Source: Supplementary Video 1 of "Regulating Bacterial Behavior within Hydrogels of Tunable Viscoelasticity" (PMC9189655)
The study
The authors embed Escherichia coli in 30% w/v Pluronic F127 hydrogels containing different proportions of a diacrylated Pluronic, which adds permanent covalent crosslinks to a physically associated micellar network. They test whether the gel's mechanical properties affect the growth and protein production of the bacteria.

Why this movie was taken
It is one of five matching movies, one per gel composition. This one is listed as DA 0, the gel with no diacrylated Pluronic and so only reversible physical crosslinks. The bacteria are ClearColi BL21(DE3), an endotoxin-free E. coli strain carrying pUC19 for ampicillin resistance, in LB medium. The gel fills a microchannel, kept at 37 °C without medium exchange, and is imaged near mid-channel and mid-height. Single panel, bright field, 20x objective, no fluorescent marker; grey levels are transmitted-light contrast in one focal plane. One frame every 15 min; the printed clock runs from 00:30 to 08:45 h. Scale bar 10 µm.

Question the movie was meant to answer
What do bacteria enclosed in this gel do over several hours, and how do their number, arrangement and overall shape change, if at all?

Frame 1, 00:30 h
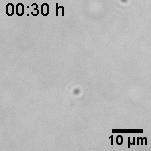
Single E. coli cells, or at most very small groups, sit isolated in the gel at the start. The cell near the centre is a compact body about 2 µm across, and a second lies at the upper edge, tens of micrometres away; faint pale patches are probably bacteria above or below the focal plane. The central cell looks round rather than rod-shaped, probably because a short rod is tilted or seen end-on; its surrounding ring is diffraction, not a capsule or cavity.

E. coli normally elongates by inserting new peptidoglycan along its side wall, then divides at mid-cell, and in liquid the daughters drift apart. Here Pluronic F127 micelles, packed together at 37 °C, surround each cell. Their mesh is known to be nanometre-scale, so LB nutrients should diffuse through while a bacterium can make room only by pushing the material aside. Without diacrylated Pluronic, the micelles hold together by reversible contacts and can rearrange under slow growth pressure.

The experiment therefore asks whether turgor-driven growth can deform this yielding matrix, and whether daughters disperse, form chains or pack into a colony. With no medium exchange, nutrients and oxygen may eventually become limiting. One frame cannot yet show growth or viability.

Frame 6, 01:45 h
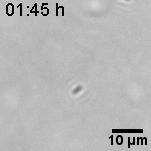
The central E. coli cell has started growing along its long axis. It went from a compact body of about 2 µm to a straight rod of about 4 µm without clearly widening, as expected if new peptidoglycan is inserted along the side wall. Lengthening was slight until about 01:15 and clearer afterwards, which suggests a lag while the cell adapted to the gel and 37 °C. A tilted rod settling into the focal plane could add to the apparent length, but the gradual change along a nearly constant axis favours growth.

The rod stays in place, neither swimming nor tumbling, so the gel holds it yet gives way to its lengthening. Probably turgor pushes the poles outward while neighbouring micelles slip and rearrange. No constriction is resolved, so division is not established, although two daughters still joined end to end could look like this. The out-of-focus patches have become more distinct, possibly because those bacteria are growing too, though focus drift could contribute.

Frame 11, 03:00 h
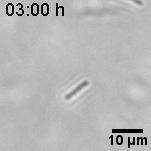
The central E. coli lineage is now growing steadily, more than doubling its length from about 4 to nearly 9 µm along the same axis, with little change in width. Each 15 min adds more length than the last, roughly as expected if new wall is inserted all along the line. The doubling time is about an hour, with no sign yet of nutrient or oxygen limitation.

Both ends advance by similar amounts while the midpoint stays put, so the gel yields at each pole but keeps the line straight. Probably micelles slip aside at the tips, while material along the flanks resists buckling.

At this length, the structure is probably two or more daughters held end to end, since E. coli in LB usually divides at a few micrometres. A faint waist appeared near the middle around 02:15, but no septum is resolved, so an undivided filament remains possible. The neighbour at the upper edge and a nearby out-of-focus body also lengthen, so linear growth is not unique to this cell.

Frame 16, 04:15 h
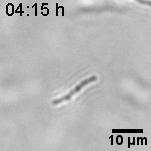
The E. coli lineage is outgrowing the straight path the gel gave it and has started to buckle. It grows from about 9 to 16-17 µm end to end, bending gently from about 03:30 into a shallow S, with local kinks by 04:15. This revises my earlier suggestion that the flanks keep it straight: they did so only while it was short. Growth all along a longer line slides more flank past the gel and drives the tips outward faster, so axial compression probably builds until bending sideways is easier. E. coli chains lengthening in a liquid crystal also buckle locally under such growth-induced drag, though at far greater lengths (PMC13506060).

Tip advance is quick until about 03:45, then slows to roughly 0.6 µm per 15 min. Nutrient or oxygen limitation could contribute, but some new length probably goes into bends, including out of the focal plane.

Two dense nodes, about 4-5 µm apart, coincide with the kinks. They favour a chain of daughters hinged at division sites, with cell ends tilting or overlapping, over one smooth filament, though septa remain unresolved. Nearby out-of-focus bacteria also keep lengthening.

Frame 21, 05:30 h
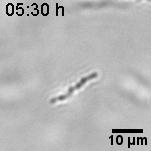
The E. coli lineage is now breaking up its outline into short units more than it is extending its tips. From 04:15 to 05:30 h, its end-to-end length rises only from about 16 to 17.5 µm, and even the traced path gains little, far below the earlier hourly doubling. Meanwhile the smooth stretches become beaded: the lower end segments first, around 04:45, then the middle kinks and pinches by 05:15, leaving dense nodes about 2-4 µm apart.

That spacing fits single E. coli cells, so the chain reading gains over a filament, although septa are still unresolved. Probably divisions are creating hinges that let compressed daughters tilt and begin to overlap, so new mass goes sideways or along the optical axis, where one focal plane hides it. The darker nodes agree with overlap. Alternatively, growth has slowed as nutrients or oxygen run down while divisions continue, giving shorter cells; this movie cannot yet separate the two. The daughters stay together, so the gel still prevents dispersal.

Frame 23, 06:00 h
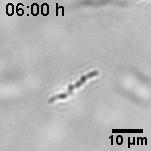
The chain of E. coli cells is folding at its middle while still creeping outward, mainly at its lower end. Between 05:30 and 06:00 h, one short central unit turns progressively across the chain axis, leaving its neighbours in an offset zigzag joined by a faint link. The end-to-end span grows by about 1 µm, from nearly 18 to nearly 19 µm. Almost all of this lies between the central unit and the lower tip, while the stretch from the central unit to the upper tip stays just under 10 µm. Growth therefore continues in this plane, though far more slowly than the early doubling.

The sharp, local kink favours a hinge at a division site over a bend in one continuous filament. Compression is probably greatest mid-chain, because gel resistance adds up from each tip inward. The upper cells stay straighter and act as a nearly fixed support, so the lower cells and the turning unit take up most of the movement. The faint link could be a cell tilting out of focus or a nearly completed separation.

The beads at the lower end have blended into a smoother arc, so my earlier note was too ready to read each bead spacing as a cell length. Nutrient or oxygen limitation remains possible.

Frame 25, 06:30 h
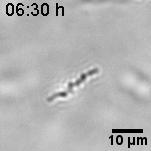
The E. coli chain is slowing, and what it still gains is on the lower side of its central fold. From 06:00 to 06:30 h the end-to-end span creeps from about 18.8 to 19.2 µm. The stretch from the turned unit to the lower tip gains about half a micrometre. The smooth lower arm supplies perhaps 0.2 µm of that, and the rest is its inner end moving away from the turned unit. The upper half keeps its length. At this pace the chain would need more than half a day to double in this plane.

The short central unit stays turned across the axis, and its faint far end shifts only slightly, so the fold tightens much less than in the previous half hour. Probably the local gel has rearranged around it, so pushing the lower tip outward is for now about as easy as folding more tightly. Toward the upper end, the terminal cell is set off from its dark neighbour by a clearer pale notch, as expected of a maturing division site, although a slight tilt could also produce it. The lower arm shows no such notch, so it may be a longer cell or an unresolved pair. No daughter leaves the chain.

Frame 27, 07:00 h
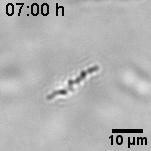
The central unit of the E. coli chain swings further across the axis while the chain as a whole barely lengthens. Its faint far end, which had pointed back toward the lower arm, turns by another 10-20 degrees, mostly by 06:45, and now shows as a short free tail beside the arm's inner end. The end-to-end span gains about 0.4 µm in half an hour, reaching about 19.6 µm, much as in the previous interval.

This fits a daughter hinged at one end: slow growth in the cells on either side probably keeps levering it sideways, and micelles held only by reversible contacts make room. A tilt that brings the far end into focus could add to the change. The notch before the upper terminal cell persists, and no daughter leaves the chain. The chain and its out-of-focus neighbours shift together, which indicates stage or gel drift, not motility.

The low rate makes nutrient or oxygen depletion in the unrefreshed channel plausible, but rising gel resistance or hidden growth along the optical axis could look the same. Slow extension alone does not show lost viability.

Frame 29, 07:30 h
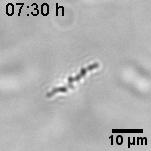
The E. coli chain still creeps outward, but only by about 0.2 µm in this half hour, close to what the frames can resolve. Its span reaches about 19.8 µm, the upper half keeps its length, and the central unit stops turning. The whole chain shifts together with its out-of-focus neighbours, so this is again drift. After the early doubling in about an hour, such a slow rate fits cells entering a slow-growing state as nutrients or oxygen run down. The matching gels support that reading: lineages that can be followed at lower and higher crosslinking all slow markedly after about 04:00, whatever the matrix around them. Gel resistance may add to the brake, and hidden growth along the optical axis remains possible.

The one local change is at the fold, where a pale gap now separates the faint tail of the turned unit from its dark upper part. Division could be finishing there without net elongation, but a small tilt or focus shift would look the same. No cell leaves the chain, so the gel still holds the daughters in place.

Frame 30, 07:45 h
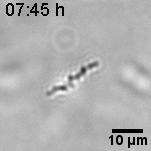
The E. coli chain shows no clear extension in this quarter hour, as expected at its present creep of only a tenth or two of a micrometre per frame. Its span is about 19.8 µm, and the central unit keeps its angle. The roughly half-micrometre shift is shared with the out-of-focus neighbours, so the gel or stage drifted. The slow rate supports a slow-growing state, probably from nutrient or oxygen depletion, but it cannot exclude growth along the optical axis or tell us whether the cells remain viable.

The pale gap between the tail of the turned unit and its dark upper part persists, so the separation seen at 07:30 was not a one-frame flicker. It is probably a boundary between two daughters, with the far one lying across the chain, though a unit bent through the focal plane could look alike. A faint diffraction ring has moved about 7 µm relative to the chain. It may be debris far from focus, and because no cell is missing from the chain, it is not evidence of a daughter escaping.

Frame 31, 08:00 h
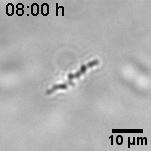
The E. coli chain is creeping, not arrested: its span is now about 20.0 µm, some 0.4 µm more than at 07:00. The gain lies between the central fold and the lower tip, while the upper half holds at just under 10 µm. The half-micrometre shift is shared with the out-of-focus neighbours, so the cells are moving with the gel or stage.

The turned unit keeps its angle, but its tail is darker and still set off by the pale gap. This would fit a daughter coming more nearly into the focal plane or thickening the column of cells there, so some growth or tilt may be continuing across the chain. The cells now generate little axial push, probably because nutrients or oxygen have run down. Hidden growth along the optical axis and rising gel resistance remain possible.

The diffraction ring moves another 6-7 µm and now lies beside the chain, while the cells hold their positions. Its source is therefore probably not held in the same gel layer, and its approach is not evidence of a bacterium joining the chain.

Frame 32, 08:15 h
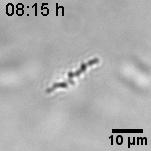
The E. coli chain does not lengthen measurably in this quarter hour. Its span is about 20.0 µm, the lower arm keeps its bend, and the tail of the turned unit remains a separate faint body across the chain. The notch before the upper terminal cell has not clearly widened. The roughly half-micrometre shift is again shared with the out-of-focus neighbours.

The fold also fails to relax. Concentrated F127 gels flow only above a yield stress, of the order of 100 Pa in 20% gels at 37 °C (PMC10528848), so the packed micelles probably hold the daughters where they were last pushed. Nutrient or oxygen depletion remains the likeliest reason for the weak push, though growth along the optical axis and loss of viability are not excluded.

The diffraction ring is no longer resolved. At its steady pace it would now lie over the chain, and no cell has been gained, lost or displaced, which supports reading it as unrelated to this lineage.

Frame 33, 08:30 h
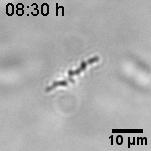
The E. coli chain has crept a little further, to about 20.3 µm. The step since 08:15 is small, but set against 19.6 µm at 07:00 the slow lengthening is clear, and it lies on the lower side of the fold. The lower arm keeps its bend, the tail of the turned unit stays separate from its dark upper part, and the upper notch is unchanged within the variation between frames. The roughly half-micrometre shift is again drift shared with the neighbours.

From the 4 µm rod at 01:45, the visible lineage has made little more than two doublings of length, most of them before 04:15. It remains largely one cell wide except at the fold, so daughters have mostly stayed in file instead of packing into a rounded colony. Depletion of nutrients or oxygen is still the likeliest brake, with hidden axial growth unresolved.

A diffraction ring now lies beyond the lower arm, on the same straight path and at the same pace as before. It has evidently passed the chain without adding or removing a cell.

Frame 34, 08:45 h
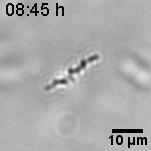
The E. coli chain ends the movie folded, mostly in file and still lengthening slightly. Its span reaches about 20.6 µm, roughly 1 µm more than at 07:00, or about half a micrometre per hour. That gain lies between the fold and the lower tip, while the upper half has held at just under 10 µm since about 06:15. The turned unit keeps its angle, with its tail still a separate faint body, and the upper notch persists. The cells have therefore slowed drastically without stopping, although a slow tilt of the lower arm into focus could supply part of the gain.

Over the whole movie, one founder cell grew into a kinked chain, probably of several daughters. The reversibly bonded micelles probably yielded enough for growth and buckling, yet held the daughters together. Depletion in the unrefreshed channel remains the likeliest brake, because lineages in the matching gels slow over the same hours, though gel resistance and growth along the optical axis are not excluded. In the more crosslinked gels with 50% and 75% diacrylated Pluronic, the in-focus lineages fold into compact clusters instead, which suggests that yielding of this gel allows the elongated shape. One lineage per gel is too few to prove it.

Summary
*E. coli* grows by inserting wall along its sides, and here it must push packed Pluronic micelles aside. These are held by reversible contacts and can rearrange. One founder, about 2 µm across at 00:30, was a 4 µm rod by 01:45, although part of that change may be a tilted rod settling into focus. The lineage reached nearly 9 µm at 03:00 and 16-17 µm at 04:15, staying about one cell wide. It bent from about 03:30 and kinked by 04:15, probably because drag along the lengthening line built up compression. Between 04:45 and 06:00 it became segmented, and a short central unit turned across the axis until about 07:00, as expected if division sites act as hinges. From 07:30 a pale gap set off that unit's far end as a separate faint body. Extension slowed steadily, from nearly 18 µm at 05:30 to 19.6 µm at 07:00 and 20.6 µm at 08:45, and did not stop. Since about 04:30 nearly all of it was on the lower side of the fold. No cell visibly left. Nutrient or oxygen depletion is the likeliest brake, because lineages in the matching gels slow over the same hours; gel resistance and growth out of focus may contribute.

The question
Partly answered. The enclosed bacteria grow without dispersing, and one founder becomes an elongated, kinked chain, not a rounded colony. Growth and straight extension show from 01:45 to 03:00, bending from 03:30, folding at 05:15-07:00, and a slow creep of about half a micrometre per hour from 07:00 to 08:45. Neighbouring bodies also lengthen, so the behaviour is probably not unique to this lineage. In the matching movies, the in-focus lineage stays a bent chain at 25% diacrylated Pluronic but folds into a compact cluster at 50% and 75%. Related work with another *E. coli* strain likewise found elongated colonies in uncrosslinked Pluronic and nearly spherical ones after covalent crosslinking (PMC12152833). Cell number cannot be counted: septa are unresolved, and segments and notches suggest several daughters without proving division. Growth along the optical axis is hidden. One in-focus lineage per gel cannot establish how crosslinking alters shape, and the movie does not show how viable the slowed cells remain.

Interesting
1. Even the early length doubling, about an hour, is slower than usual for *E. coli* in LB; a comparison strain grew at about 1.2 per hour, a doubling of roughly 35 min (PMC10972114). Lineages at 25%, 50% and 75% diacrylated Pluronic start at a similar pace, so permanent crosslinks probably do not set it. The ClearColi strain itself, Pluronic or low oxygen might. The rate is fairly secure; the cause is not. Compare liquid LB, non-gelling Pluronic and gel at matched oxygen.

2. Extension slows between 03:45 and 04:15, soon after bending begins at 03:30. Compression might restrain wall growth, or length might move out of plane, since the chain darkens faster than it lengthens. However, the 50% and 75% lineages fold by about 02:45 and still slow lastingly only after about 04:00, which favours a shared shortage over buckling. Confidence is moderate, with one lineage per gel. Perfusing fresh medium would test depletion, and confocal volumes with a membrane dye would show hidden growth.

3. The central chain and the elongated out-of-focus neighbours lie along different directions. Each founder's orientation may set its chain axis, with no gel-wide alignment. Confidence is low, given so few chains. Compare founder and chain angles across many lineages, with and without flow during filling.

